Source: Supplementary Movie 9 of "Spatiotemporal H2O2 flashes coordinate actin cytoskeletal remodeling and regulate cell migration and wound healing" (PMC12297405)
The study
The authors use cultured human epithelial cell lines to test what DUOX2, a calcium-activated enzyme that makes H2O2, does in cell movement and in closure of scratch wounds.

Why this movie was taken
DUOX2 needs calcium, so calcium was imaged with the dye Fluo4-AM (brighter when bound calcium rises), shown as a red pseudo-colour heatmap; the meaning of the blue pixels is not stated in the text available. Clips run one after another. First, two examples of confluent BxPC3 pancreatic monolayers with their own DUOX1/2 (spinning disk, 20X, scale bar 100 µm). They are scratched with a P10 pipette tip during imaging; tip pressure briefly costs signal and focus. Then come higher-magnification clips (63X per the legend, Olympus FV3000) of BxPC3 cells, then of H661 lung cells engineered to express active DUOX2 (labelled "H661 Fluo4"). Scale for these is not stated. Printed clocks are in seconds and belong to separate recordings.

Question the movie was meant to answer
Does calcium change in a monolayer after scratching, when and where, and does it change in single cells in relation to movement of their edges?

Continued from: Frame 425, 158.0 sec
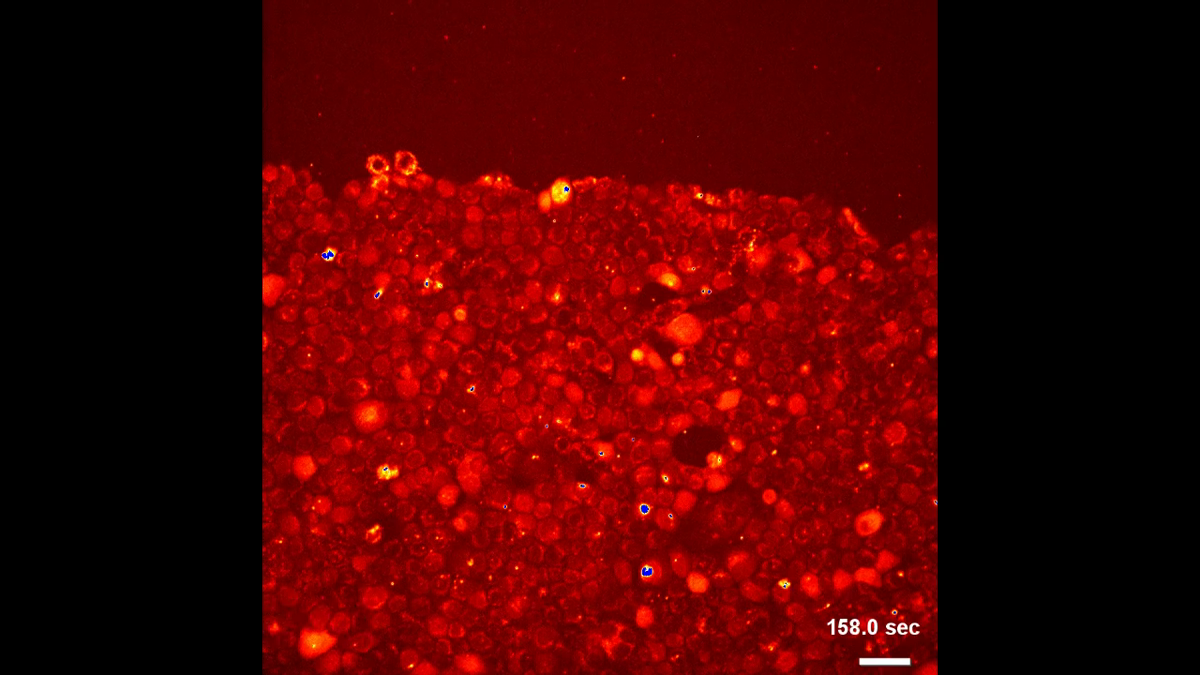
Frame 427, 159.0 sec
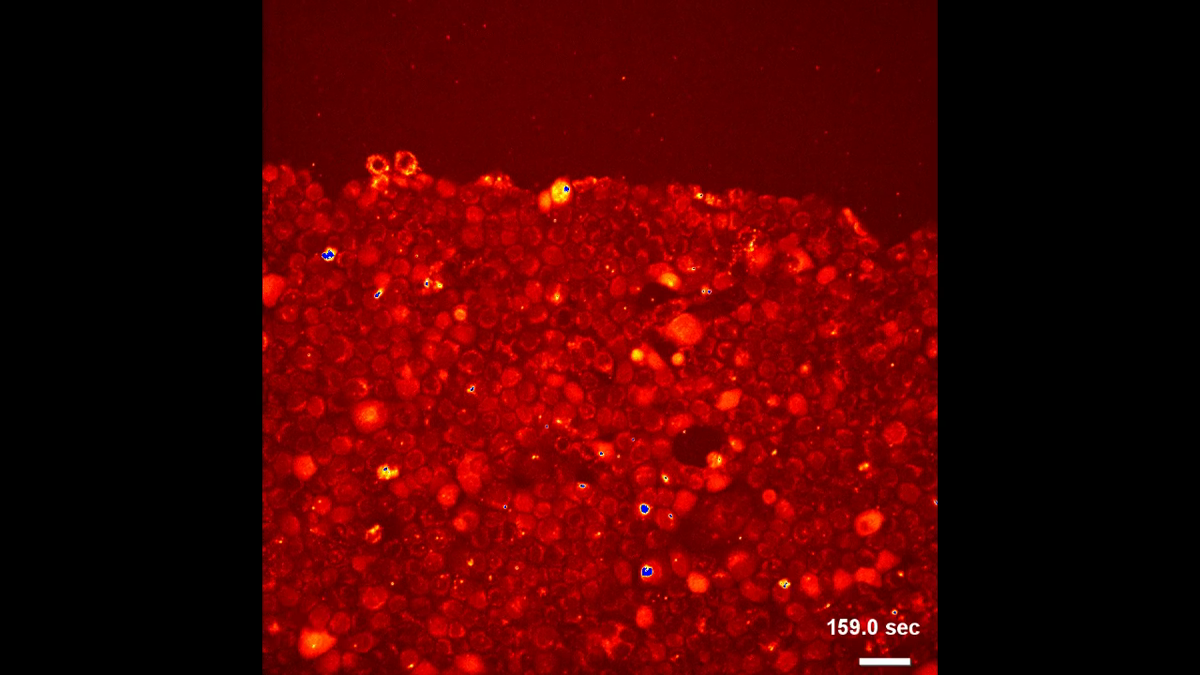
The sheet does not visibly change over this one second: no new cell fires, no cell empties, and the wound margin stays where it was. That fits the slow phase of recovery. The rise after the cut filled whole rows of cells within a second, whereas pumps lower calcium over tens of seconds, too slowly to show here.

About 65 seconds after wounding, the sheet is therefore a mixture, and recovery is incomplete. Some cells are back to dim rings, while many keep modestly filled bodies, so most rows still hold about half or more of their peak Fluo4 rise. A few cells, including several bordering the natural gaps, stay much brighter. Those probably have continued calcium entry or slower clearance, although some may simply hold more dye or have been bright before the cut.

If the dye reports calcium faithfully, any DUOX2 activation still under way would be weaker than at the peak but spread across the whole wounded sheet, and not limited to a band at the wound or to the few brightest cells.

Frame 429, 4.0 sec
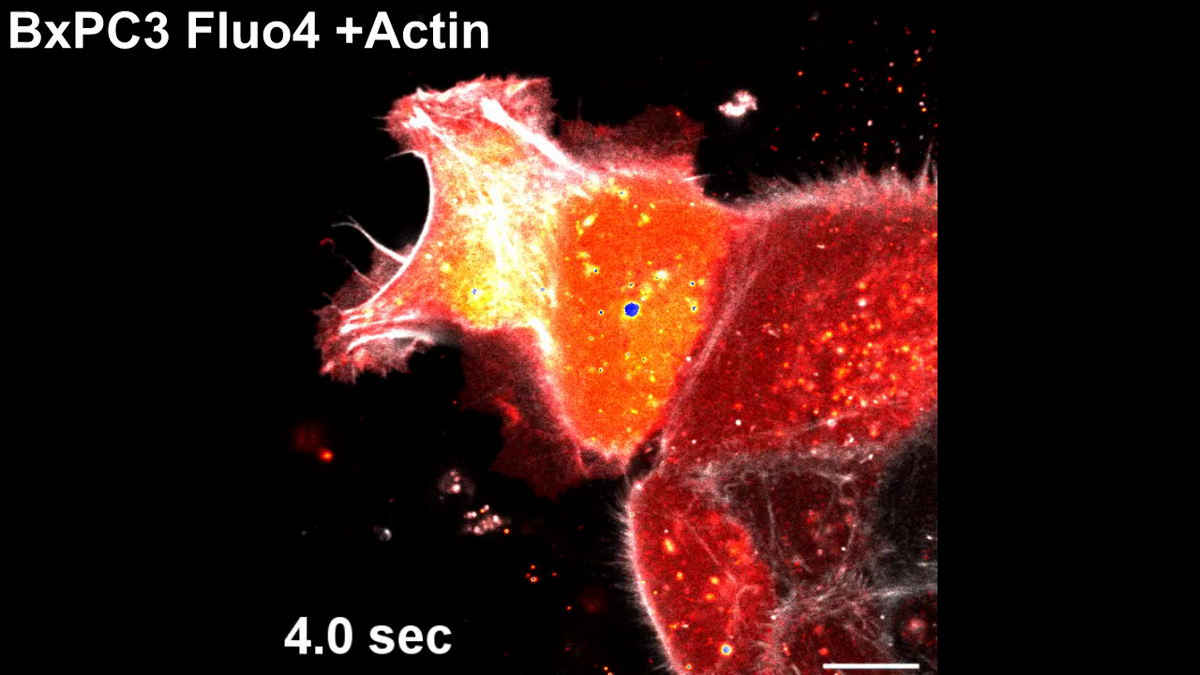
This is a new recording: a few BxPC3 cells at the free edge of a group, where actin now shows how they grip and pull. The outermost part extends two ruffled, actin-rich protrusions, and a smooth concave actin cable spans between them. That shape is typical of an edge under contractile tension, held by adhesions at its ends. Fine fibres beyond the cable may be filopodia or retraction fibres, and thin lamellae flank the cell body.

Fluo4 is much stronger in this outer region, which may be one cell or two, than in the neighbours just behind it. Calcium is therefore probably higher there, though dye loading, cell thickness and the actin overlay also contribute. The lamellae look dim at least partly because they are thin. Bright puncta are probably dye trapped in vesicles.

Elevated calcium could promote myosin contraction and DUOX2 activity here, but one frame cannot show whether this edge is advancing, retracting or holding.

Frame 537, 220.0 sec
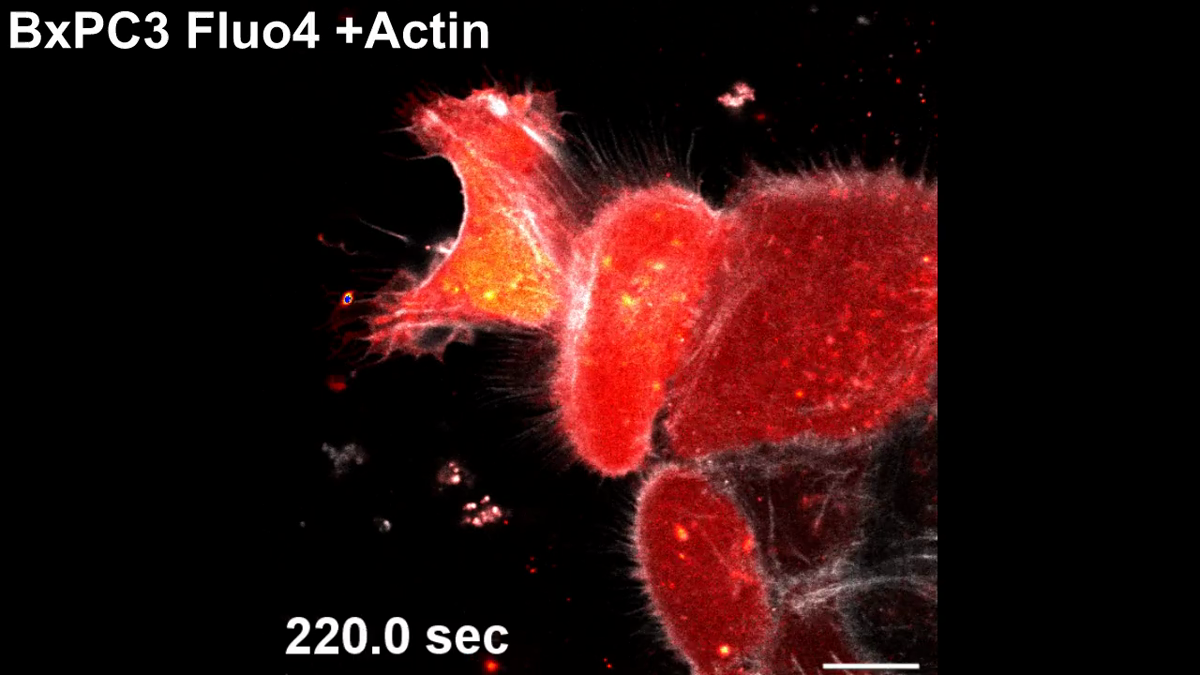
A calcium transient passes through several cells of this group, and it precedes withdrawal of the edge in the cell that shows it most. My uncertain outer region is two cells. The one behind the outermost cell is already brightening by 16 sec, peaks near 44 sec and is back to its starting Fluo4 level by 76 sec. Its lamellae pull in only slightly at first; most withdrawal falls between about 30 and 76 sec, leaving fine retraction fibres and a stronger actin rim, and a gap opens against the cell behind. Calcium-calmodulin probably activates myosin contraction, perhaps with adhesion release, though contraction could itself open stretch channels.

The flare is not confined to that cell. The small cell farther back rises more weakly, peaks 52 to 64 sec and recovers by about 85 sec, and the outermost cell rises modestly to about 70 sec before dimming, although strong overlay makes its size uncertain. The large flat neighbour barely changes. These staggered delays suggest a messenger shared between cells, such as IP3 through gap junctions or released ATP.

The outermost cell draws inward steadily from about 85 sec, after its own modest rise. DUOX2 could respond to these brief pulses, but its H2O2 output is not shown.

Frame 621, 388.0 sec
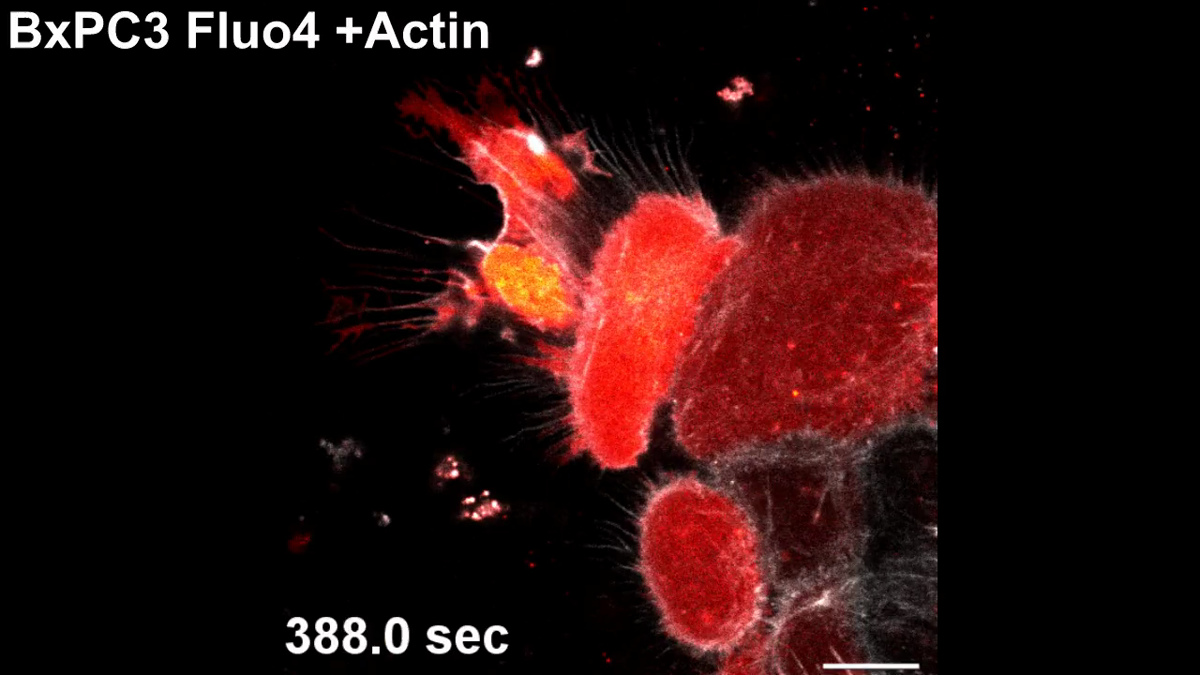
The outermost cell keeps pulling its body inward while small, thin protrusions appear at free edges, all without a new calcium flare. Its lower arm shrinks steadily through the whole interval, leaving a compact body joined to the other arm by a narrowing bridge, with long retraction fibres marking where membrane stayed attached. Fluo4 holds nearly steady in this body, probably partly because it thickens as it rounds. The small cell farther back also shortens into an oval without flaring again. All three contracting cells had brightened in the first 90 seconds, so this slower contraction may be a lasting consequence of that transient, perhaps through RhoA and ROCK, with no need for another one; a pulse shorter than the 4 seconds between images could still be missed.

The outermost cell's other arm extends an irregular thin lamella from about 236 sec onward, and the cell that flared earlier sends small tongues among its fibres, faint by about 268 sec and clearer by 388. They contain Fluo4 but little labelled actin, so they may be blebs or fresh lamellae with sparse or poorly labelled actin; a slight focus shift could exaggerate them. Protrusion after the flare suggests that withdrawal is reversible.

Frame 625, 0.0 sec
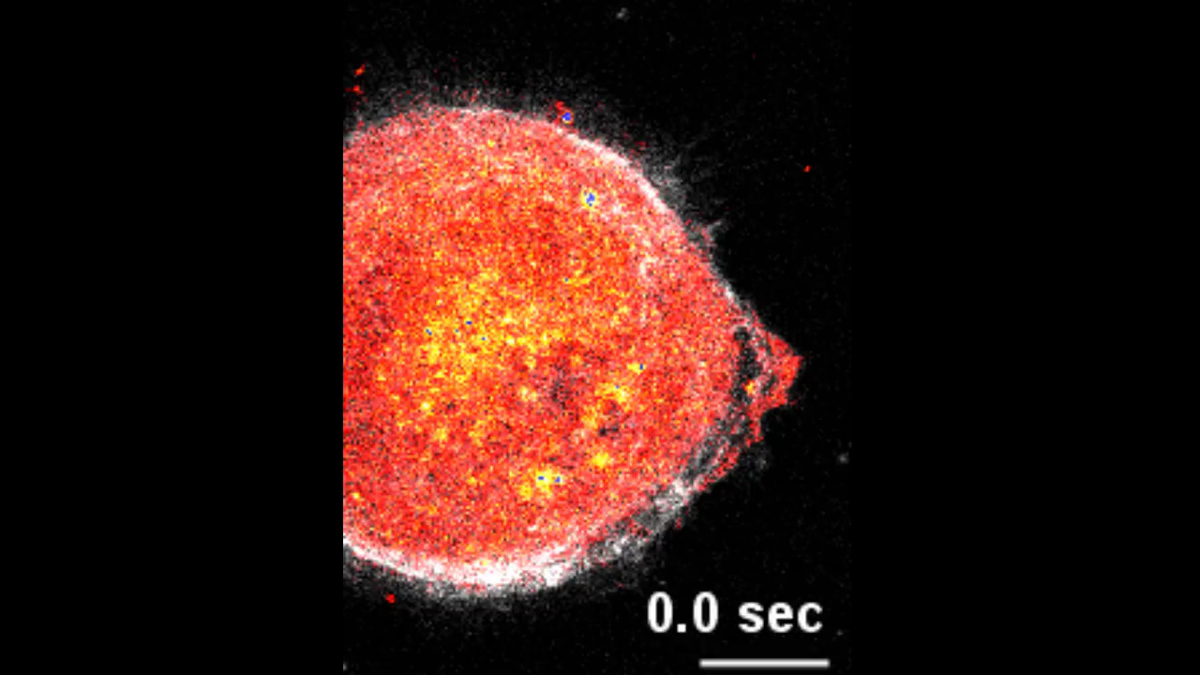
This is a new recording of part of a single rounded cell, probably BxPC3 although this frame carries no cell label, so the first cluster's withdrawal has not continued into this shape. Actin is concentrated in a rim that is thickest along one flank, with fine filopodia or retraction fibres beyond it. A smooth, convex edge like this suggests cortical tension around much of the cell. At one end, a small pointed tongue of thin cytoplasm extends past the rim, partly separated from the body by dark gaps. It could be a new lamella, a fold or a piece left behind by retraction.

Fluo4 is brightest toward the cell centre and in scattered puncta. Greater thickness and dye trapped in organelles probably explain much of this, so it need not mean a calcium gradient. The few blue pixels sit mainly within the brightest spots, perhaps marking the top of the scale. This is only a baseline: neither a calcium transient nor edge movement can be judged yet.

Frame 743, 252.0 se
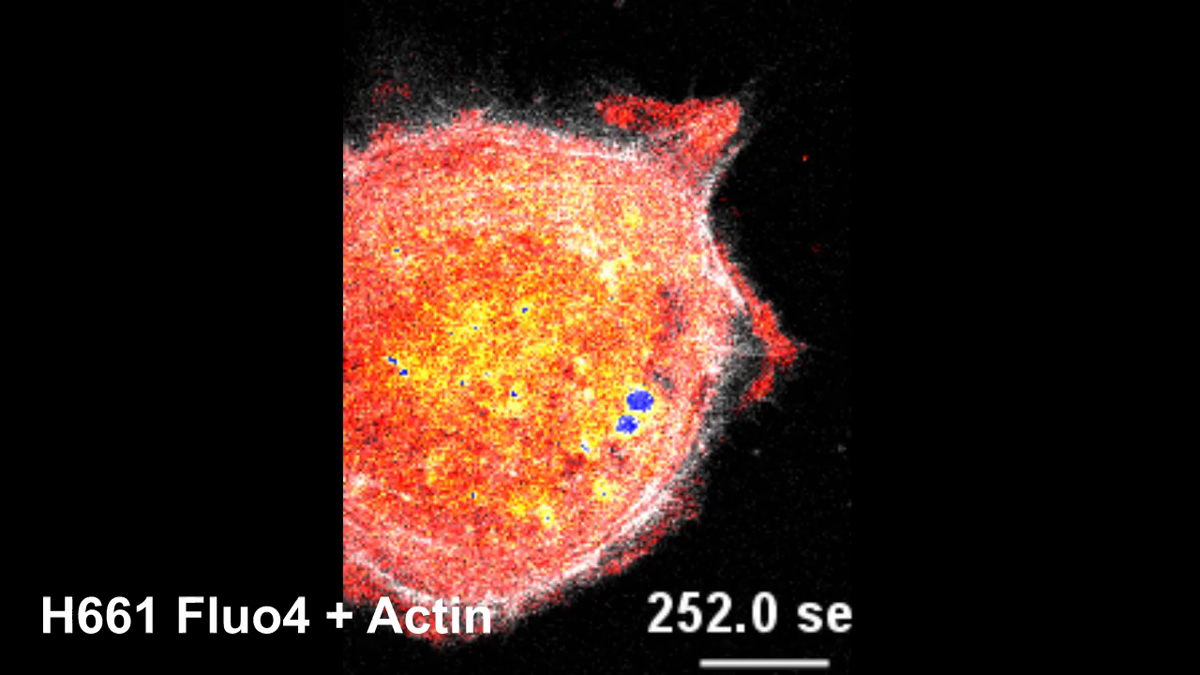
This cell extends and withdraws its edge repeatedly without a large cell-wide calcium flare. It carries the H661 label, so my guess of BxPC3 was wrong: these cells express engineered, active DUOX2. The pointed tongue folds into an actin-rich ruffle by 42 sec, is gone by 70, and is back at the same place by 161. A second protrusion then starts beside it as thin strands by 182 sec, just before the tongue withdraws by 203; the second broadens and the tongue is out again by 252, with a concave, actin-lined margin between them. This fits alternating actin polymerization and myosin-driven retraction, with persistent fibres or adhesions probably guiding regrowth.

Fluo4 in the body stays broadly steady until about 189 sec, then steps up slightly by 203 to 210 sec, as the second protrusion grows and the tongue retracts. A small calcium rise is possible, though thickness or focus could explain it. Two puncta behind the tongue enlarge to the top of the scale over the same seconds and stay so. They look like dye-filled vesicles or organelles more than cytosolic calcium. Brief or local pulses feeding DUOX2 at the thin edge could be missed between images seven seconds apart.

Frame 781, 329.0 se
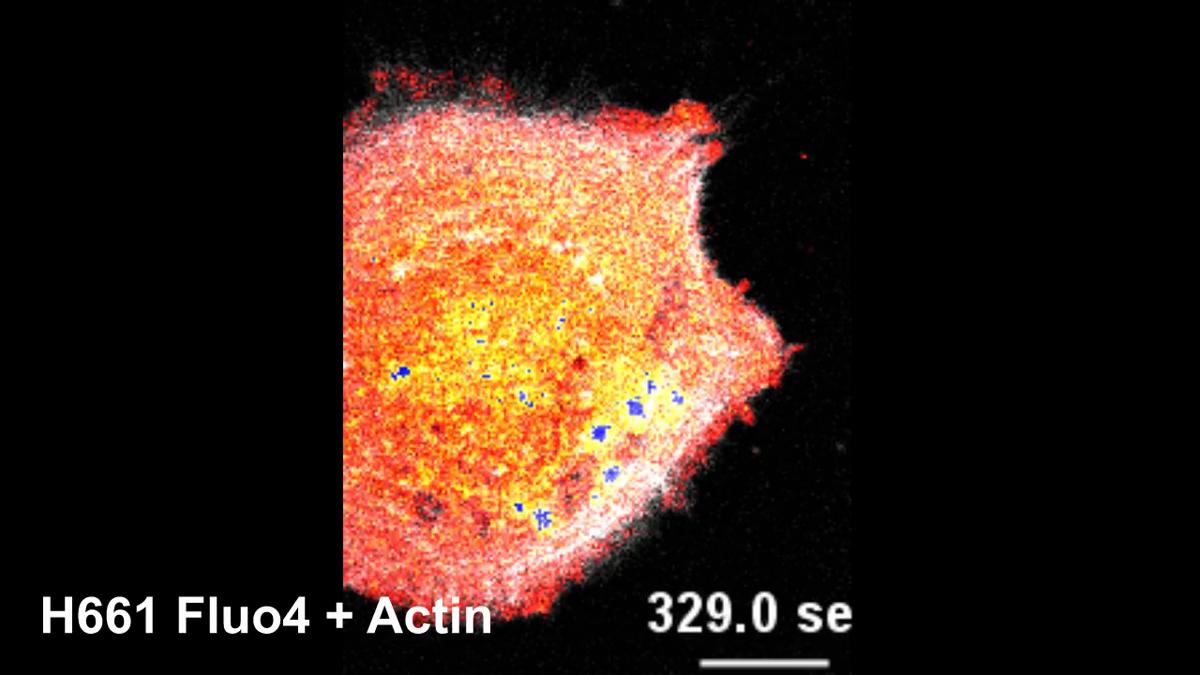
The cell now turns two flickering protrusions into broader, more solid extensions. The second protrusion thins to an actin-streaked remnant by 273 sec, regrows by 294 and by 315 forms an actin-filled corner continuous with the body. The older tongue shrinks to a small tag by 280 to 287 sec and disappears by 294. New lamellae then appear at its site by 301, meet by 308, and by 315 to 329 fill into a wide wedge joined to the body. A fine spike of actin persists where the tongue had been and the wedge regrows along it, supporting guidance by lasting fibres or adhesions. Actin now extends into the wedge, and the dark gaps have closed, probably as branched actin fills the lamella. The margin between the two extensions stays concave, as under tension between adhesions.

The area around the puncta behind the wedge looks brighter by 329 sec, but the actin overlay strengthens there too, so this view cannot show whether calcium rose before the wedge broadened. The two large puncta also give way to several smaller ones, so clustering vesicles, thickness or focus could contribute. Local calcium entry or release could feed DUOX2 and actin remodelling here, but it is not shown.

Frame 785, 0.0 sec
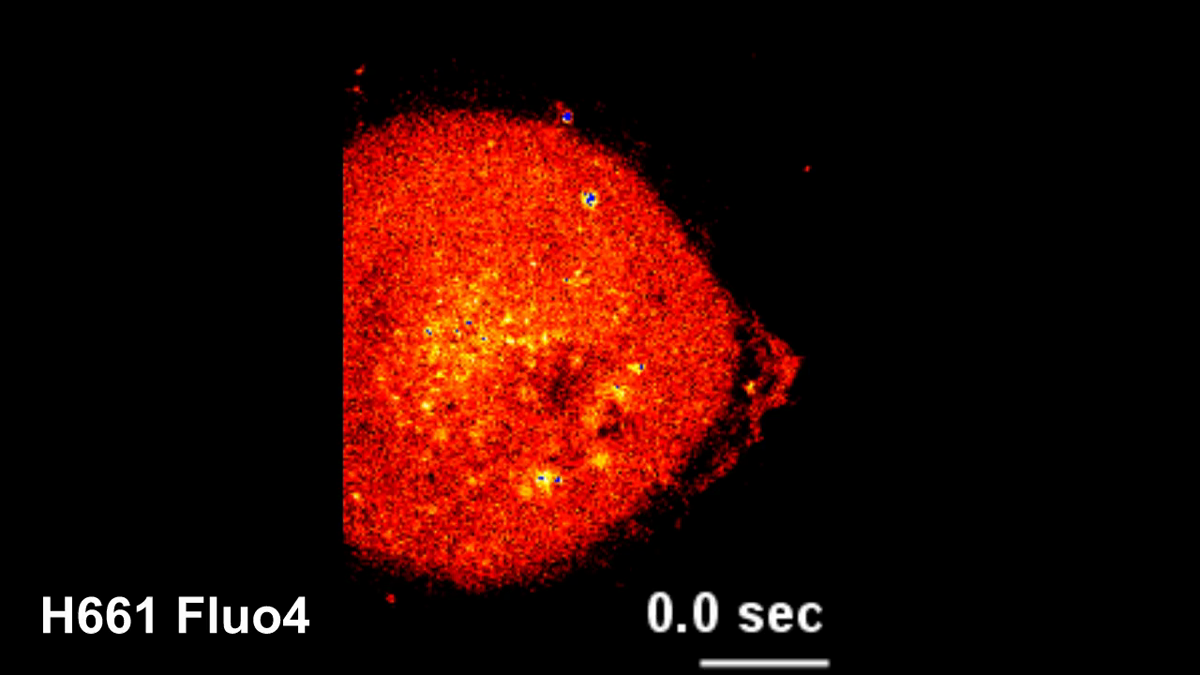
This appears to be the same H661 cell back at its starting state, now shown by Fluo4 alone, so the wide wedge has not collapsed and calcium has not suddenly fallen. The pointed tongue again sits partly separated from the body by dark gaps, at the site that later fills into the wedge, and the flank that later grows a second corner is still smoothly convex. Seen against 329 sec, the cell made a net advance there, beyond mere flicker.

Without the actin overlay, Fluo4 is fairly even through the body, modestly higher centrally and in puncta, with dark patches that are probably vacuoles or organelles excluding dye. No gradient points toward the future wedge, so resting bulk calcium does not visibly mark where it will form. The tongue carries only thin strands of dye and one small bright spot. Puncta still reach the top of the display scale without the overlay, tying that mark to Fluo4.

Whether Fluo4 rises as the edge extends still needs testing, since overlaid actin could have brightened the 329 sec view.

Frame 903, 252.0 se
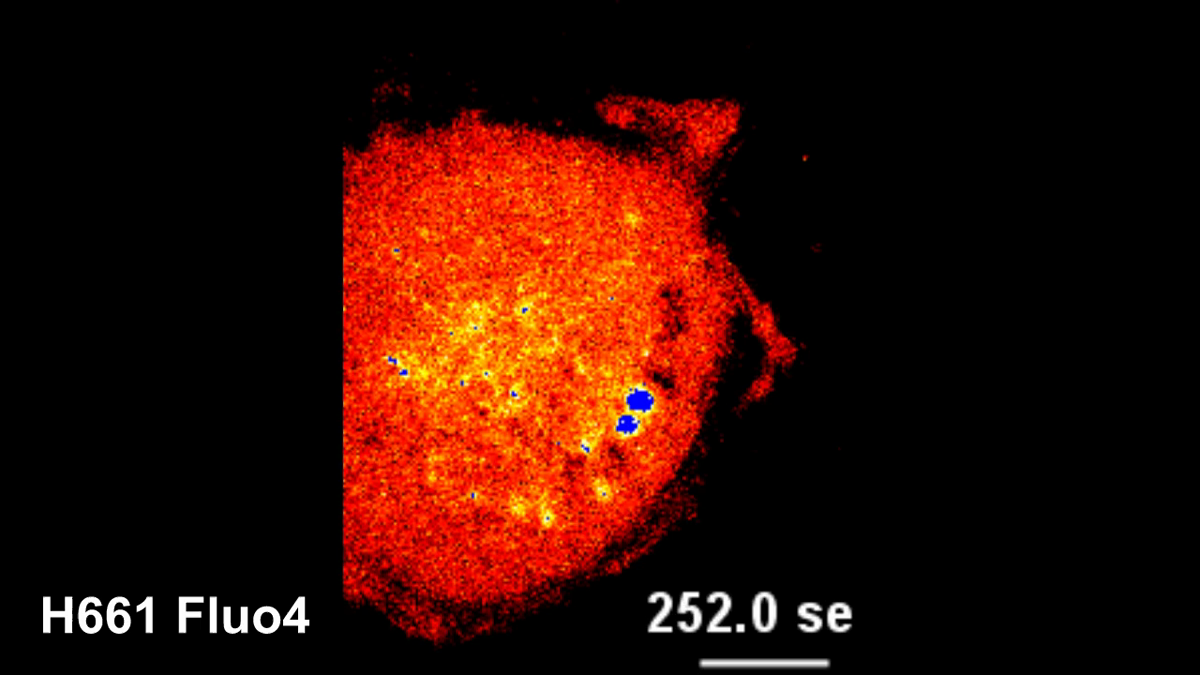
The cell cycles its edge with no large calcium flare, but Fluo4 alone shows one small step as the edge changes. Body signal is broadly steady to 84 sec, then dips at 126; the puncta fade with the dip, so focus probably explains it. Through the tongue's withdrawal by 70 sec and its regrowth by 161, bulk Fluo4 shows no matching flare, so this cycling probably depends on local actin and myosin.

The second protrusion appears as thin strands by 175 to 182 sec and as large patches by 189. Body Fluo4 then steps up by about 8 percent between 189 and 210 sec, a little more in the cytoplasm behind the tongue, and stays up to 252. Extension therefore starts before the step, while the tongue's second withdrawal coincides with it. A modest calcium rise, perhaps through stretch-gated channels, could accompany retraction here, but thickness or focus could mimic it, because the two large puncta enlarge at the same moment. They then persist to 252, far longer than typical calcium puffs, supporting dye-rich vesicles.

By 252 the second protrusion is a lamella joined to the body. It is no brighter than nearby cytoplasm, but its thinness could mask higher local calcium that might feed DUOX2.

